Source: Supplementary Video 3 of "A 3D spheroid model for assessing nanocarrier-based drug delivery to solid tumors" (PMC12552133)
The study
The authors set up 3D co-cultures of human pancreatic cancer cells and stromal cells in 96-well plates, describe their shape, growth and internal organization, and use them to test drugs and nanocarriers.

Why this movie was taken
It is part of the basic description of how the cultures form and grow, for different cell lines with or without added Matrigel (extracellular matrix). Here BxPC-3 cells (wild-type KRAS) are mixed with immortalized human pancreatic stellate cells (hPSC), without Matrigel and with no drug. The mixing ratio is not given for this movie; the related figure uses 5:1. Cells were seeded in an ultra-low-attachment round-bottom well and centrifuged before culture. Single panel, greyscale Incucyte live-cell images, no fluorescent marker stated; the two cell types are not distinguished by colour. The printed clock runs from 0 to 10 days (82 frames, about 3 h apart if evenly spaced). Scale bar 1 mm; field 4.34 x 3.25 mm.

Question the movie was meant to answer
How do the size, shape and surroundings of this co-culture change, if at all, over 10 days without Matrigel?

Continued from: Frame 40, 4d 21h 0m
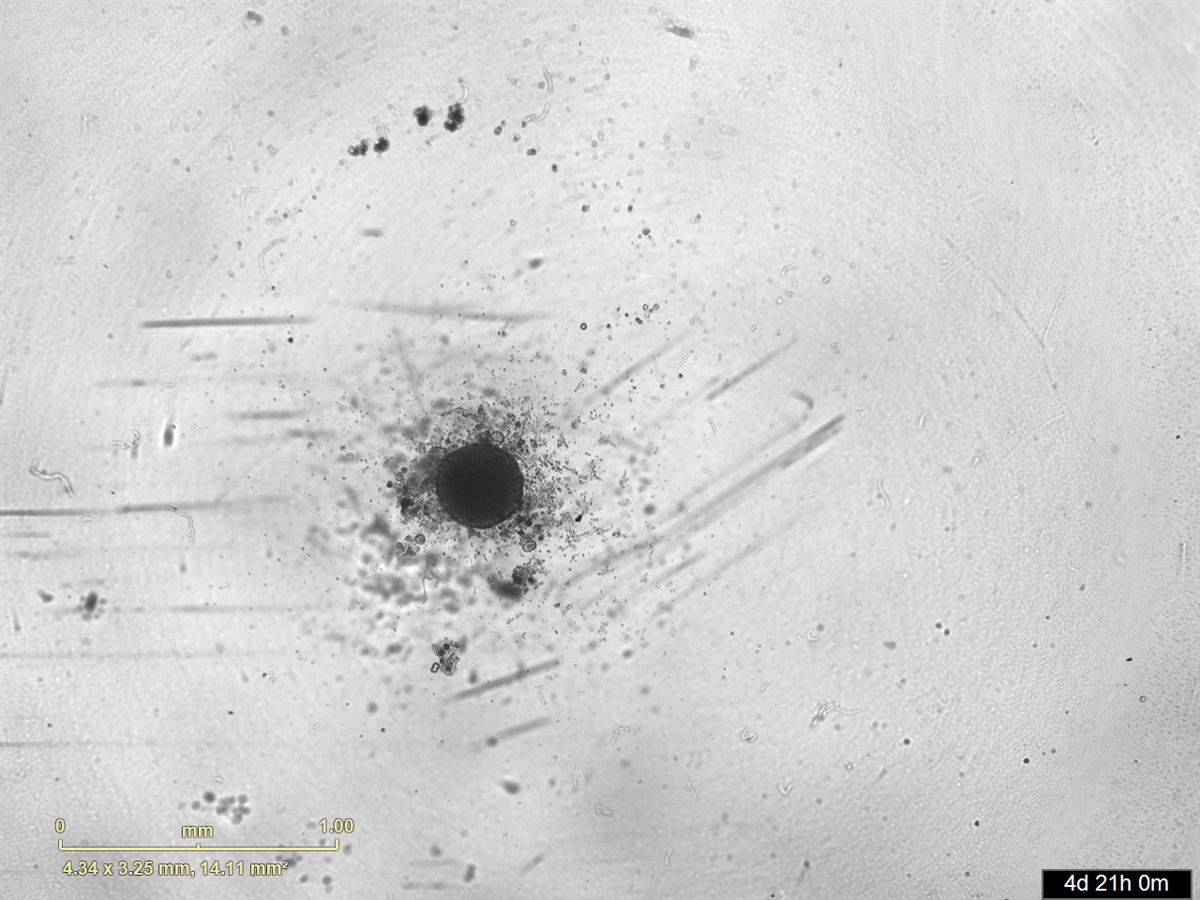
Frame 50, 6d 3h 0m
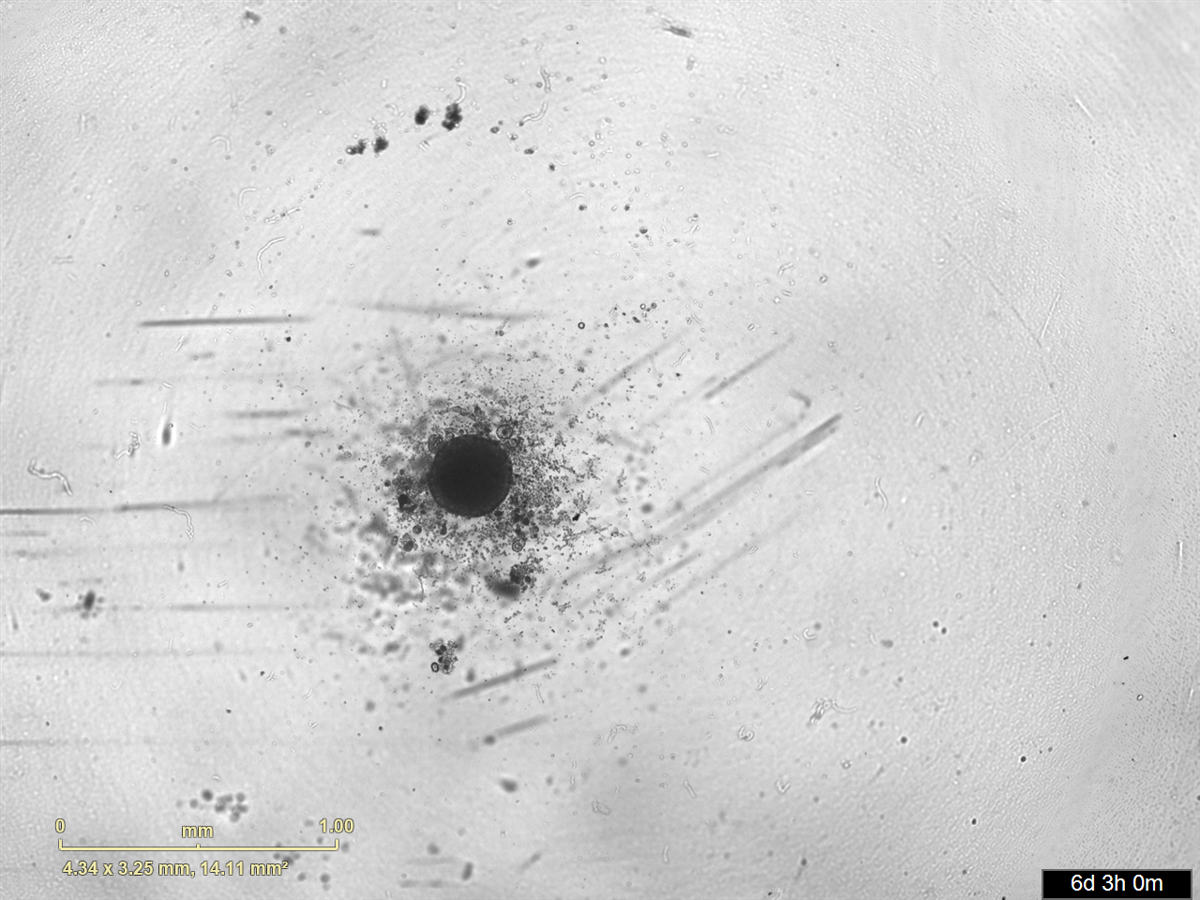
The spheroid remains a self-contained tissue that is narrowing very slowly, while cells and fragments continue to collect around it. The core stays round but goes from about 0.31 to 0.30 mm, a small change that is consistent across many frames. Any division is therefore more than matched by shedding, death or tighter packing.

The core also shifts back and forth. Against fixed marks, it jumps about 0.085 mm away from the stranded chain and sideways by 5d 0h, and returns over the next 6 to 9 h. It then moves about 0.06 mm toward the chain between 5d 12h and 5d 18h, returns by 5d 21h, and moves that way again by 6d 0h. Reversals without deformation suggest small flows or plate movements rocking a loosely resting body, rather than cells pulling it steadily.

Nearby clumps and most of the halo stay put as the core shifts, so they remain largely unattached. The clearest case is the clump that has long touched the core: at 5d 21h the core slides off it and leaves it whole, with its own outline. The halo keeps thickening, probably through shedding and breakup of dying cells, though viability is unmeasured. The stranded chain is unchanged.

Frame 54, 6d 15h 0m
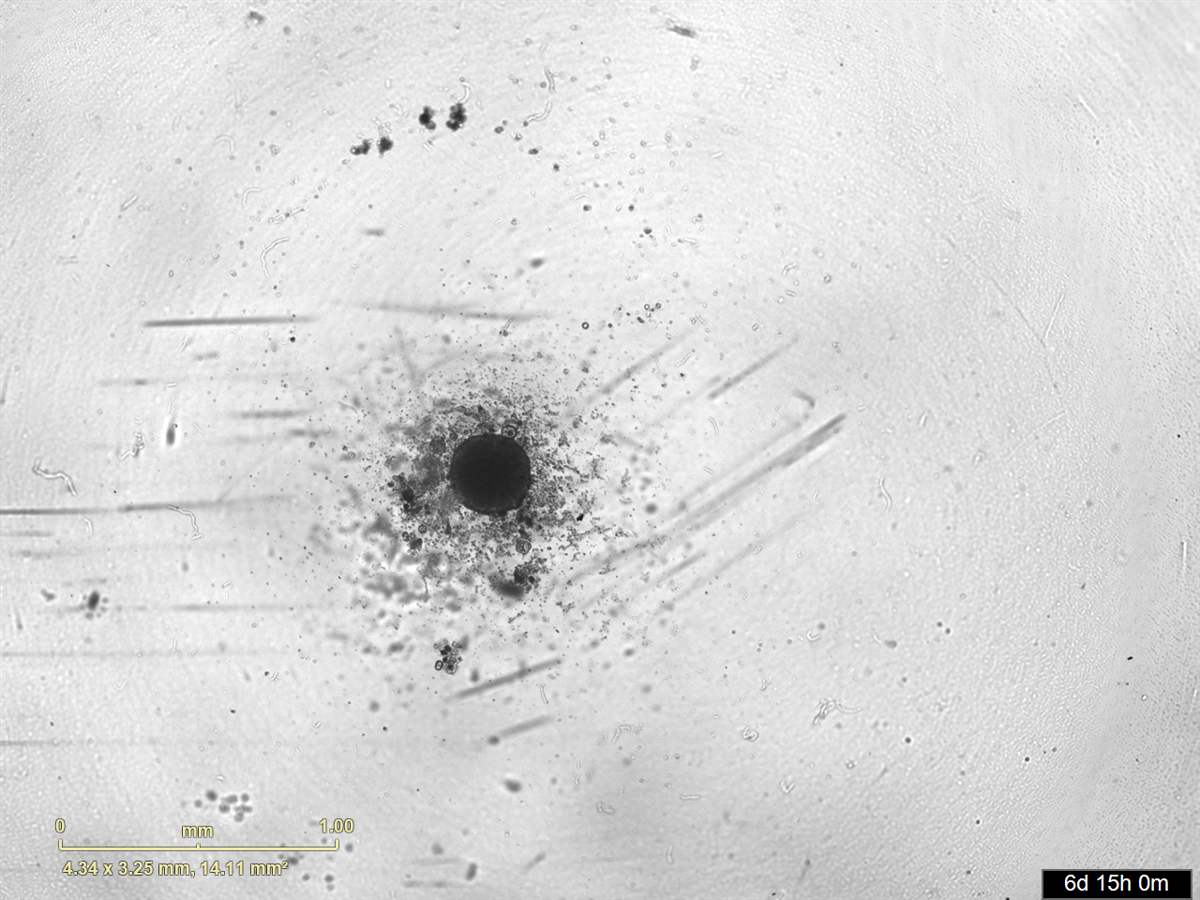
The spheroid is still a rigid, rounded tissue resting loosely among its shed cells, and it is being rocked without growing or deforming. Measured against fixed marks, the core shifts about 0.07 mm away from the stranded chain by 6d 6h and partly returns by 6d 9h. It then barely moves until 6d 12h, before jumping about 0.08 mm toward the chain and sideways by 6d 15h. Movement in bursts with changes of direction supports small flows or plate handling over steady migration or pulling by cells.

The halo clumps and rounded cells hold their places as the core slides past them, so several days side by side have still not bound most of them to it. The flank the core has just left is not bare: granules and pale cell material lie there, perhaps previously hidden at or beneath its edge.

The core stays just under 0.30 mm wide, so any division is still matched by loss or tighter packing. The halo thickens only slightly, and the stranded chain does not change measurably.

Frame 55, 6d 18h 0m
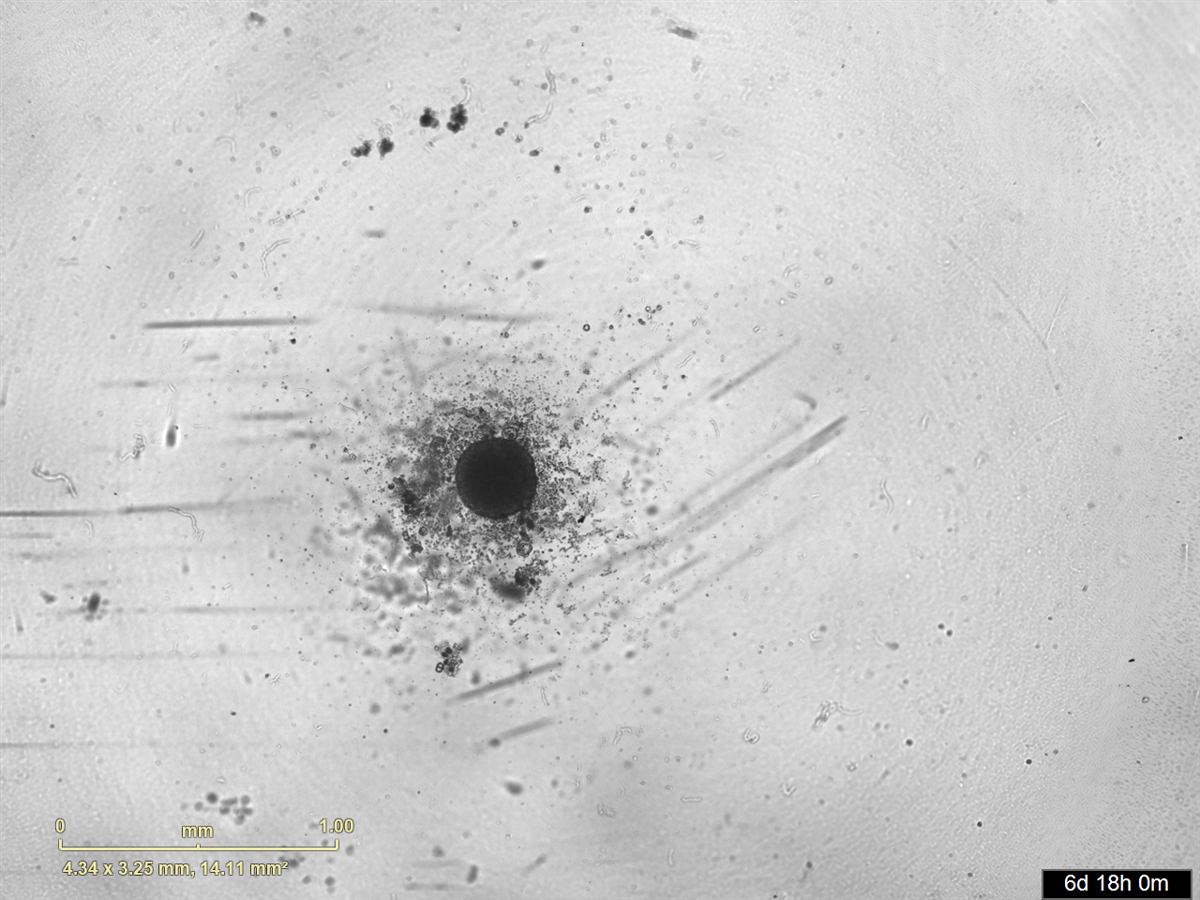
The spheroid has settled after its last jump and remains a closed, cohesive tissue that is neither growing nor gathering in its surroundings. Against the fixed marks, the core moves only about 0.015 mm, mainly sideways, compared with about 0.07 mm in the previous interval. This burst followed by near-rest again fits a loosely resting body nudged from outside better than steady pulling by cells.

The core's width stays at about 0.3 mm, while its slightly squared outline looks rounder. Cortical tension and cell-cell adhesion could restore a round surface, but a small roll presenting a different profile could look the same, so this is weak evidence of active rounding.

The rounded clump beside the core's edge keeps its place and outline as the core shifts, so contact still does not mean firm attachment. The halo and stranded chain show no measurable change, giving no sign of new shedding, outgrowth or recruitment over these three hours.

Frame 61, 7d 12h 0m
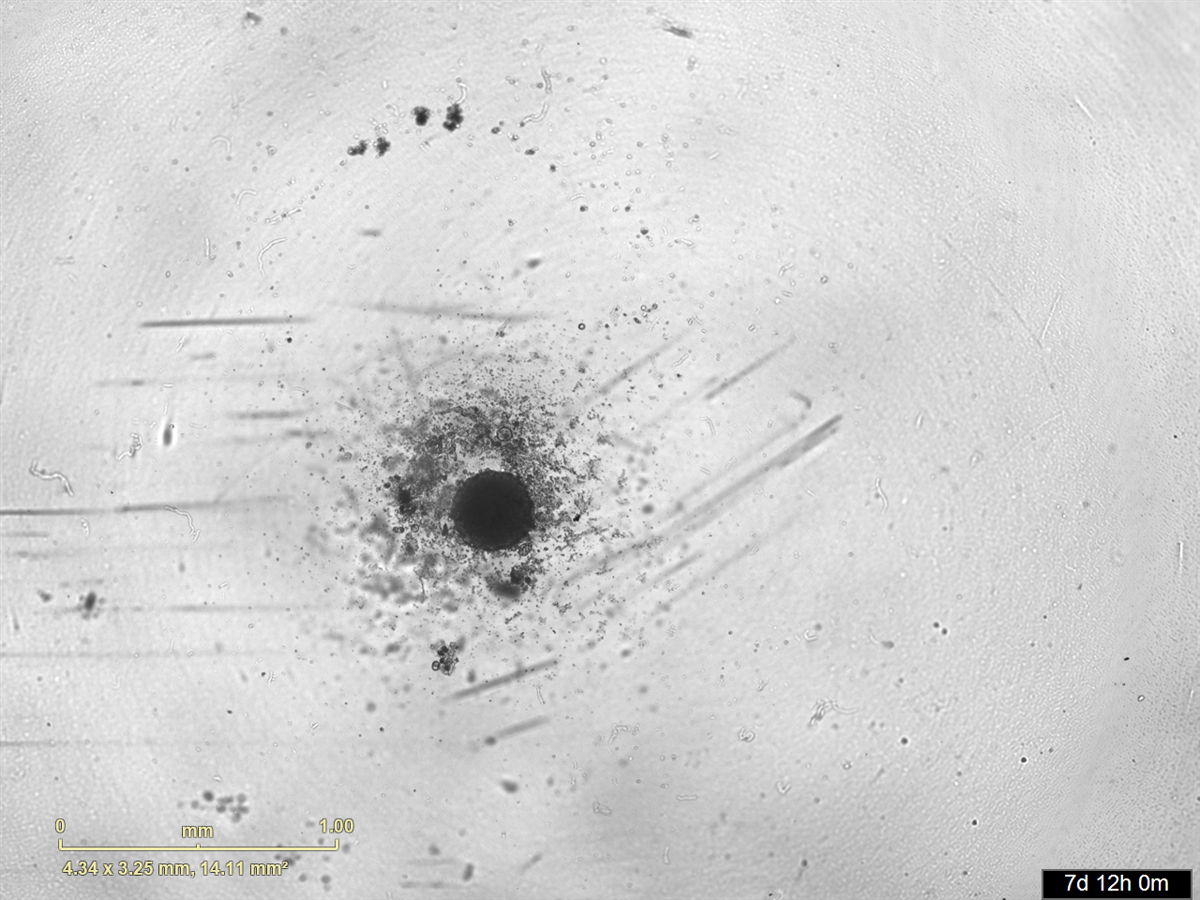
The spheroid is again being shifted as one cohesive body, and this exposes how its debris halo formed. Against fixed marks, the core drifts about 0.04 mm by 6d 21h, jumps about 0.12 mm over the rounded clump at its edge by 7d 0h, retreats more than half that way, moves out again, and then nearly rests after 7d 9h. Such reversals fit rocking by small flows or handling; steady cell pulling would not explain them. The clump reappears in place when the core rolls off it, so it was not bound or dragged.

The core leaves a pale, sparsely littered patch bordered by dense granules. At this seat, most shed cells and fragments had therefore collected around the core rather than beneath it. The patch remains visible 12 h later, so this material neither follows the core nor visibly migrates back.

The core is about 0.29 mm wide, slightly narrower than before the jump, with no net growth. Its outline alternates between slightly flattened, squared and rounder as it moves, so the rounding at 6d 18h was more likely a rolled profile than active reshaping, and part of the narrowing may be too. Short bumps on the edge may be surface cells or adhering debris.

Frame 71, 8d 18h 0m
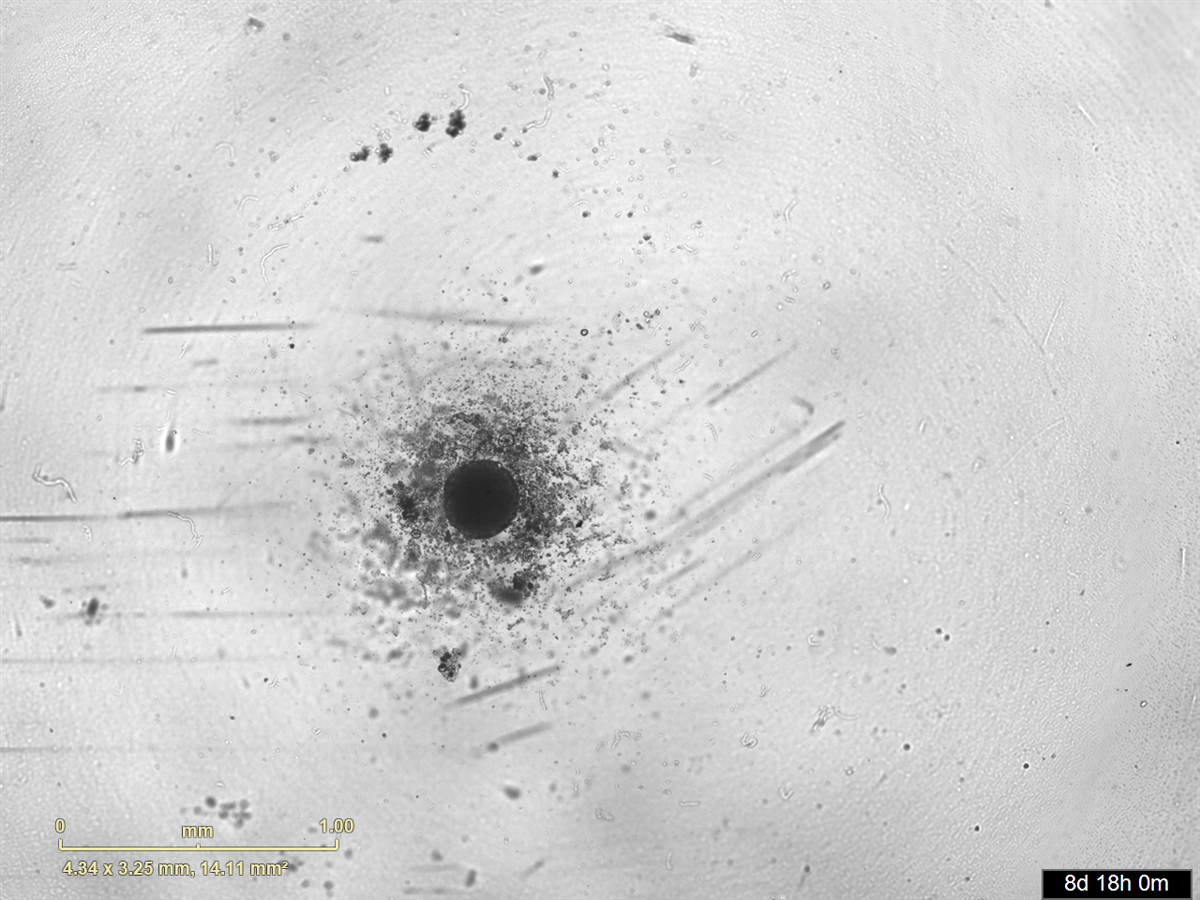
The spheroid has been rocked back toward the stranded chain as one cohesive body, and its halo has not followed. Against fixed marks, the core first eases about 0.05 mm the other way until 7d 21h. It then jumps about 0.11 mm back and sideways by 8d 0h and lies almost still for the next 18 h, again favouring a brief flow or handling event over pulling by cells.

The core now covers most of the pale patch, and its vacated site beside the rounded clump is strewn with granules. The pale patch therefore looks like its long-term seat, which shed material settled around, whereas at its temporary site the core probably rested on debris without binding it, though some granules could have washed in.

The core measures about 0.27 by 0.29 mm, against about 0.29 mm at 7d 12h and 0.32 mm around day 3. This slow shrinkage fits shedding, death or tighter packing, with division, if any, not keeping pace. The latest narrowing appears as the core shifts, so a rolled profile may contribute. The halo thickens a little further, and the chain is unchanged.

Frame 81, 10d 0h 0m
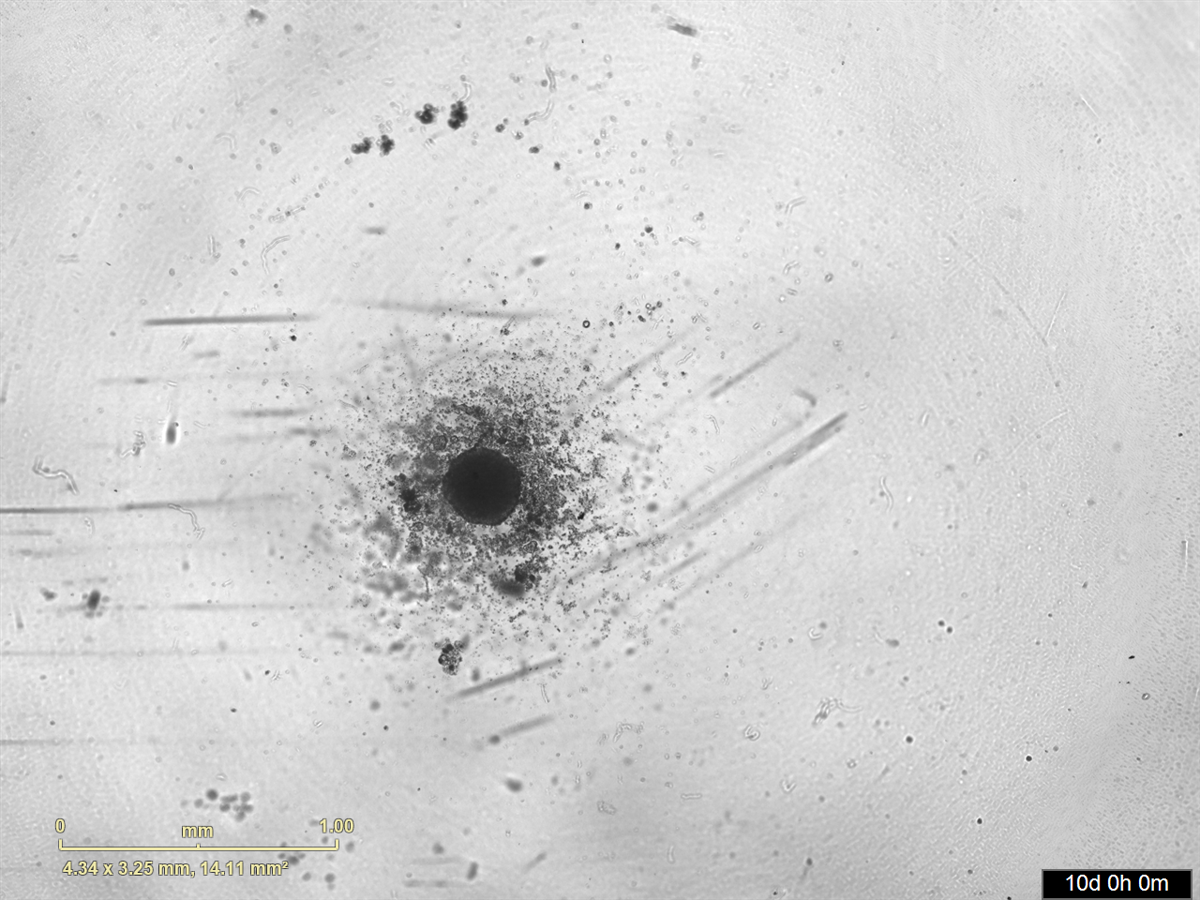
The spheroid ends the movie as a compact tissue at a steady size, with any cell gain roughly balanced by loss or tighter packing. Over these 30 hours the core stays about 0.28 mm wide, so the slow shrinkage of the preceding days does not measurably continue. It creeps only about 0.02 mm toward the stranded chain, with no further jump. Its edge remains closed, with small bumps that may be surface cells or adhering debris, but there is no outgrowth.

The halo, the clumps within it and the chain hold their places, so shedding and delivery are now very slow.

Over 10 days without Matrigel, these cells built a cohesive spheroid by rapid compaction, most of it in the first two days, then narrowed slowly from about 0.32 to 0.28 mm and never enlarged. Weakly bound cells were left outside, and much of the halo probably comes from shed or dying cells. Lack of matrix signals, poor viability or crowding could each hold back growth. Proliferation, viability and stellate-cell location remain unresolved without markers.

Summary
BxPC-3 cancer cells and stellate cells, denied a substrate and Matrigel, hold on to one another and pull themselves into a tissue. At 0 h they form a loose sedimented sheet about 1.2 mm wide. By 6 h they are a connected, darkening aggregate that has also slid down the curved well, by 18 h a rounding body about 0.46 mm wide, and by 1d 6h a smooth core of about 0.36 mm with loose cells outside. Cadherin adhesion and actomyosin tension probably drive this, but no marker shows it. Stellate-cell pulling may help but is not required in principle, since BxPC-3 cells alone form compact spheroids (PMC11940881).

Compaction then slows, reaching about 0.33 mm by 2d 12h, most of it before 1d 18h. At 2d 21h a disturbance, probably fluid flow or handling, moves the core intact and strips much of its fringe. Later displacements, including those at 5d 0h, around day 7 and by 8d 0h, also shift it as one body without lasting deformation. Small cells and granules accumulate around it, mostly from day 3 to day 7. The core narrows slowly to about 0.28 mm by day 8 and then holds, with no outgrowth.

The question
Size falls steeply in the first two days and slowly until about day 8, with no net growth over 10 days. Shape changes from an irregular sheet (0 h) to a scalloped aggregate (18 h) to a nearly circular, smooth-edged core (2d 18h onward). The surroundings change from stranded chains and open fringe to a broad halo of shed cells and fragments (6d 3h, 10d), while a few distant clumps persist.

The movie answers clearly for outline and surroundings, and only partly for growth: width is not cell number, height is unseen, and focus shifts blur some early edges. It is one well. The paper's companion well of the same mixture with 2.5% Matrigel behaves oppositely, its main dense mass enlarging about threefold in area from 12 h to 10 days, but one well each cannot show reproducibility.

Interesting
First, the core excludes a weakly bound fringe. One rounded clump touched it for more than two days, yet when the core slid away at 5d 21h the clump was left whole. This could be adhesion-based sorting or rejection of dying cells. I am confident of the weak binding, not its cause. Labelling each cell type, with E-cadherin and viability stains, would separate these.

Second, the core narrows from about 0.32 mm (2d 18h) to 0.28 mm (from day 8) beside a thickening halo. If spherical, it would lose about a third of its volume, suggesting shedding, death or tighter packing. The trend is steady over many frames, but parts of it coincide with shifts of the core, so a rolled profile could contribute. Volumetric imaging, cell counts, Ki-67 and cleaved caspase-3 would test it.

Third, crowding does not easily explain the lack of growth. The small stranded clumps also fail to enlarge visibly, despite presumably easy access to medium, and with Matrigel a far larger, dense mass keeps growing. PANC-1 with stellate cells shows the same contrast in the companion movies: little net growth without Matrigel, steady growth with it. Missing matrix signals or poor viability are therefore more likely. Confidence is moderate at best, with one well per condition. EdU and viability labelling of clumps and core, with and without Matrigel in replicate wells, would test this.

